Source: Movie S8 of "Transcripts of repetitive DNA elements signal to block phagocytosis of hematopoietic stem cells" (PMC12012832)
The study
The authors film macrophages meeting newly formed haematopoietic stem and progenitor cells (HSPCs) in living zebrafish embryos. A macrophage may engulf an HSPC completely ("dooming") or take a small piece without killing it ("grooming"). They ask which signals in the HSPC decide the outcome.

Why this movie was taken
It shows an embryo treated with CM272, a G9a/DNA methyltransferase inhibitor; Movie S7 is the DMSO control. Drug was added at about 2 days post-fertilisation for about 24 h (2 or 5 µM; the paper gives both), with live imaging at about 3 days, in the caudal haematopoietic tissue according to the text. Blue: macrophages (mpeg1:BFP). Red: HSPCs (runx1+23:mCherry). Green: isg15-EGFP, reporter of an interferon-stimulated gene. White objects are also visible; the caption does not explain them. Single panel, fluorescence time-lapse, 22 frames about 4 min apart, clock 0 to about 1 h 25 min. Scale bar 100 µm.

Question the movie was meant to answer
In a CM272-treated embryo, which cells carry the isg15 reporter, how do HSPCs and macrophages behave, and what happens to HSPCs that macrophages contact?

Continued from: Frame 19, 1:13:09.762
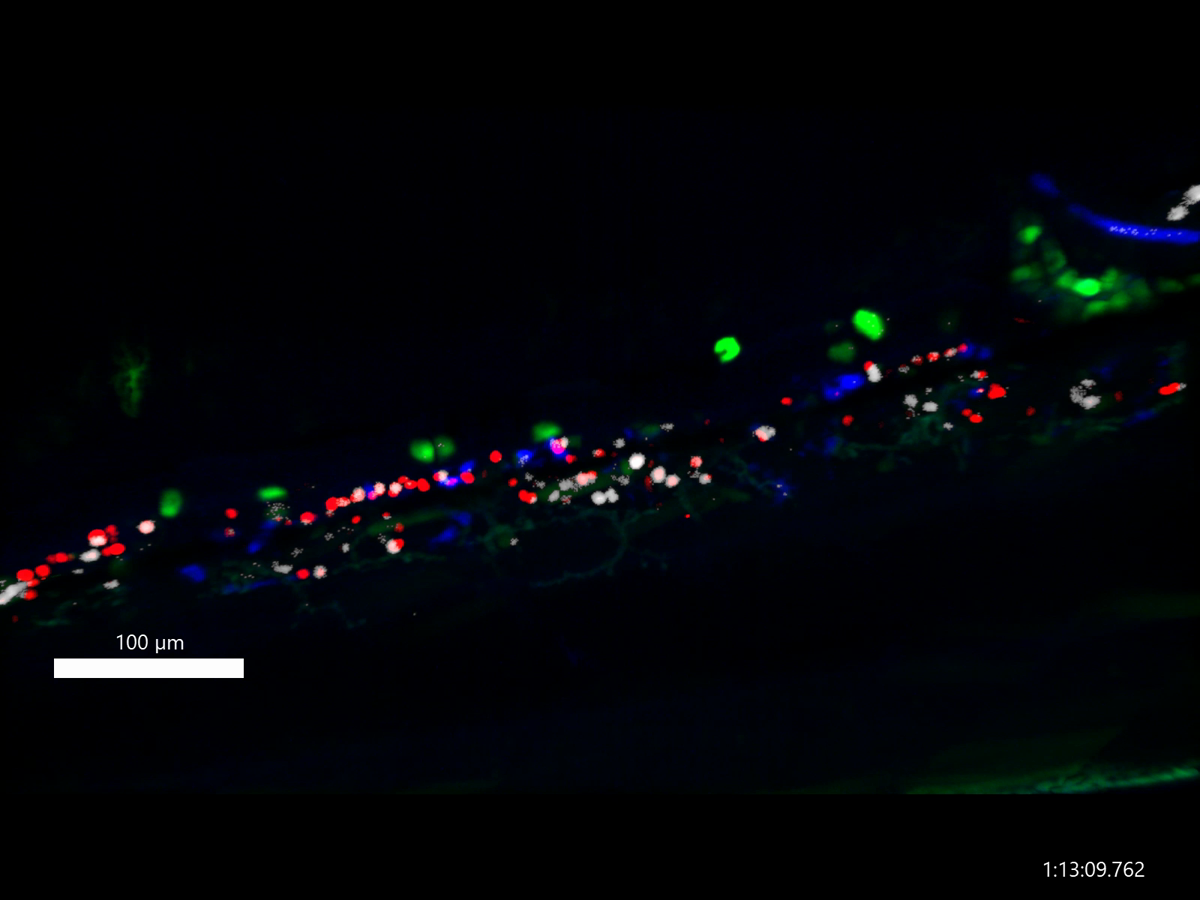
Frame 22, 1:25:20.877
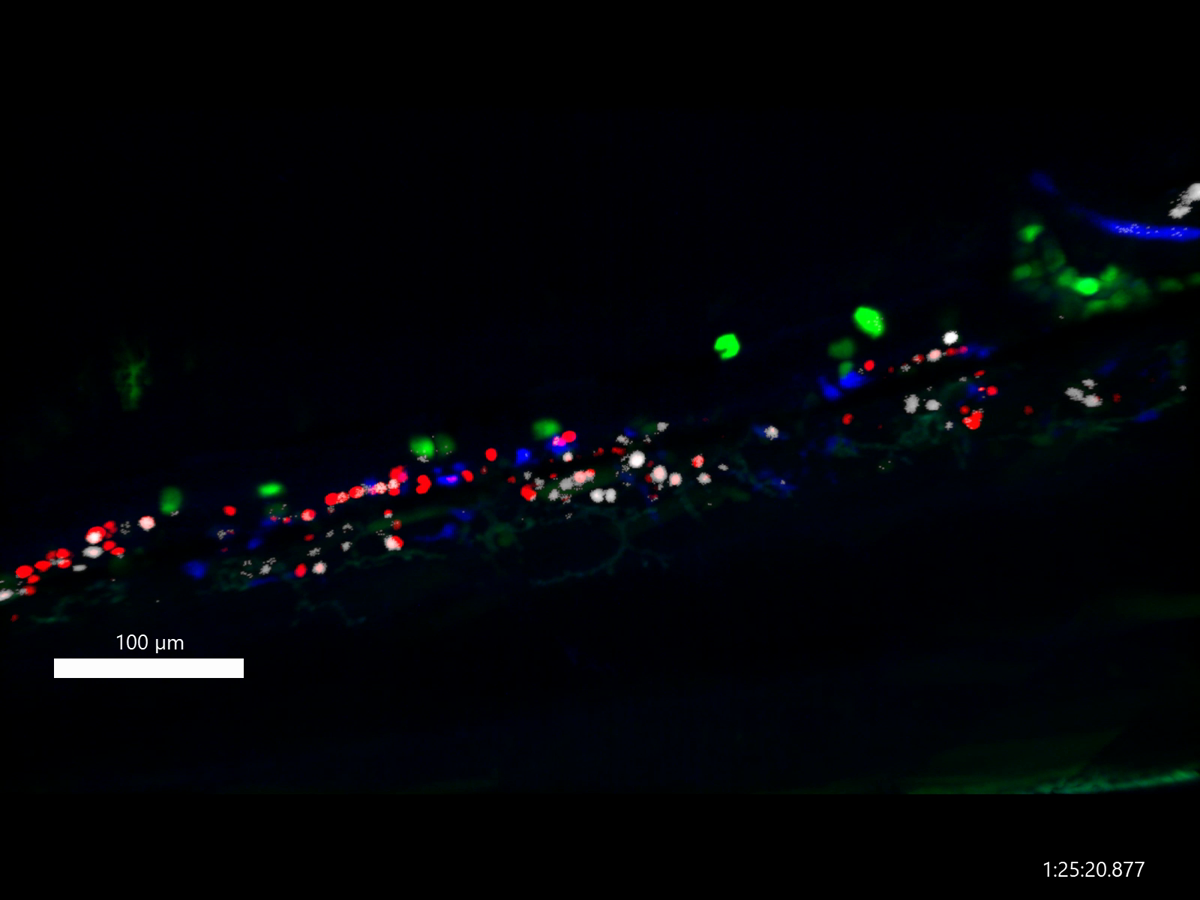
HSPCs end the movie still lodging, leaving and touching macrophages, and no contact has led to a resolved killing. Beside the paired isg15-bright cells, white covers the capture candidate at 77 minutes, but at 81 and 85 a mCherry body about 4 µm across again lies within the macrophage's BFP outline, and the HSPC next to it stays intact. The signal has neither been released nor visibly digested, so a taken-up cell or piece is possible, and lasting overlap in depth remains the alternative.

At the pair nearer the cloaca, the neighbouring white cell is gone by 81 minutes while the HSPC keeps its mCherry. The speck in the other macrophage is seen faintly at 81 and not at 85, when a small isg15 cell, probably mobile, lies against its partner. At the pair between, a distinct mCherry cell stands beside the BFP overlap from 81 minutes, either an HSPC emerging or a newcomer. The isolated mid-niche macrophage again loses visible mCherry but keeps BFP and white speckle, so uptake of a piece there is possible but untraced.

New cells still arrive: a bright white cell appears beside the cloacal end of the HSPC row at 81 minutes and rounds up nearby by 85, probably lodging after a blood streak.

Over 85 minutes, the clearest isg15 signal stays in the large, stationary cells, although two have faded to a half and a third of their start; reporter in HSPCs remains unproven because of the white.

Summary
The caudal haematopoietic tissue is a vascular niche where HSPCs arriving in blood lodge beside macrophages. From other work, these macrophages read HSPC surface signals before grooming or engulfing them (PMC9524573). After about a day of CM272, the niche stayed populated for 85 minutes. Many HSPCs kept their places, while repeated streaks along the ventral margin (0, 20–32, 48, 61–65 and 81 min), probably in the caudal vein, and single cells appearing and disappearing indicated continued traffic. Macrophages reshaped locally, making both brief and prolonged contacts. The closest capture candidate lies beside the paired isg15-bright cells: a white body bordered by BFP at 44–48 min, then a mCherry body 4–5 µm across within the macrophage outline, seen again at 81–85 min when white did not mask it. In a macrophage near the cloaca, a 3 µm mCherry speck appeared at 61 min and faded, as a groomed piece might. Other HSPCs stayed intact through long contact.

The brightest isg15 signal stayed in large, stationary cells. The one nearest the tail tip and one of the pair fell to about a half and a third of their starting signal, while the pair's other cell brightened slightly and two more stayed bright. Focus drift is likelier than reporter shut-off.

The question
Partly. isg15-EGFP is clearest in large, unidentified stationary cells on the ventral margin and a tissue cluster near the cloaca (0–85 min); smaller, dimmer cells also carry it, some probably mobile. HSPC expression is unproven because unexplained white masks many of them. Most HSPCs lodge and some exchange, while macrophages reposition and touch them. Contacted HSPCs often keep mCherry (48, 61 and 85 min). mCherry within BFP makes uptake of a cell or piece plausible at two macrophages, but no engulfment, digestion or transfer is followed from start to finish, and 4-minute sampling and depth overlap limit the reading. The DMSO embryo (S7) has isg15-bright cells of similar size, number and position, some also fading, and similar mCherry–BFP overlap, so neither can be attributed to CM272 here. White is essentially absent from S7, and one embryo per condition cannot show whether that is biology or display.

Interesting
1. The strongest isg15 reporter lies in large cells along the ventral, fin-side margin, outside the HSPC chain, in both treated and DMSO embryos. They could be stromal, epithelial or immune cells that sense interferon, or carry leaky reporter. I am confident of the pattern, not of identity or cause. Lineage markers, endogenous isg15 in situ hybridisation and interferon-receptor loss would test this.

2. HSPCs near the mid-niche isg15-bright pair keep a single-file row from 24 to 85 min, although individuals change. The row runs along the ventral side, so the wall of the caudal vein may offer repeated docking sites. I am confident of the row, moderately so of docking. An endothelial reporter with faster imaging, or photoconverting single HSPCs, would test residence.

3. Small isg15 cells come into view beside macrophages, by the paired cells at 32–36 min and near the cloaca at 85 min. They could be patrolling leukocytes carrying interferon-response signal, or cells drifting into focus. My confidence is low. A neutrophil reporter and z-resolved tracking at shorter intervals would separate these.

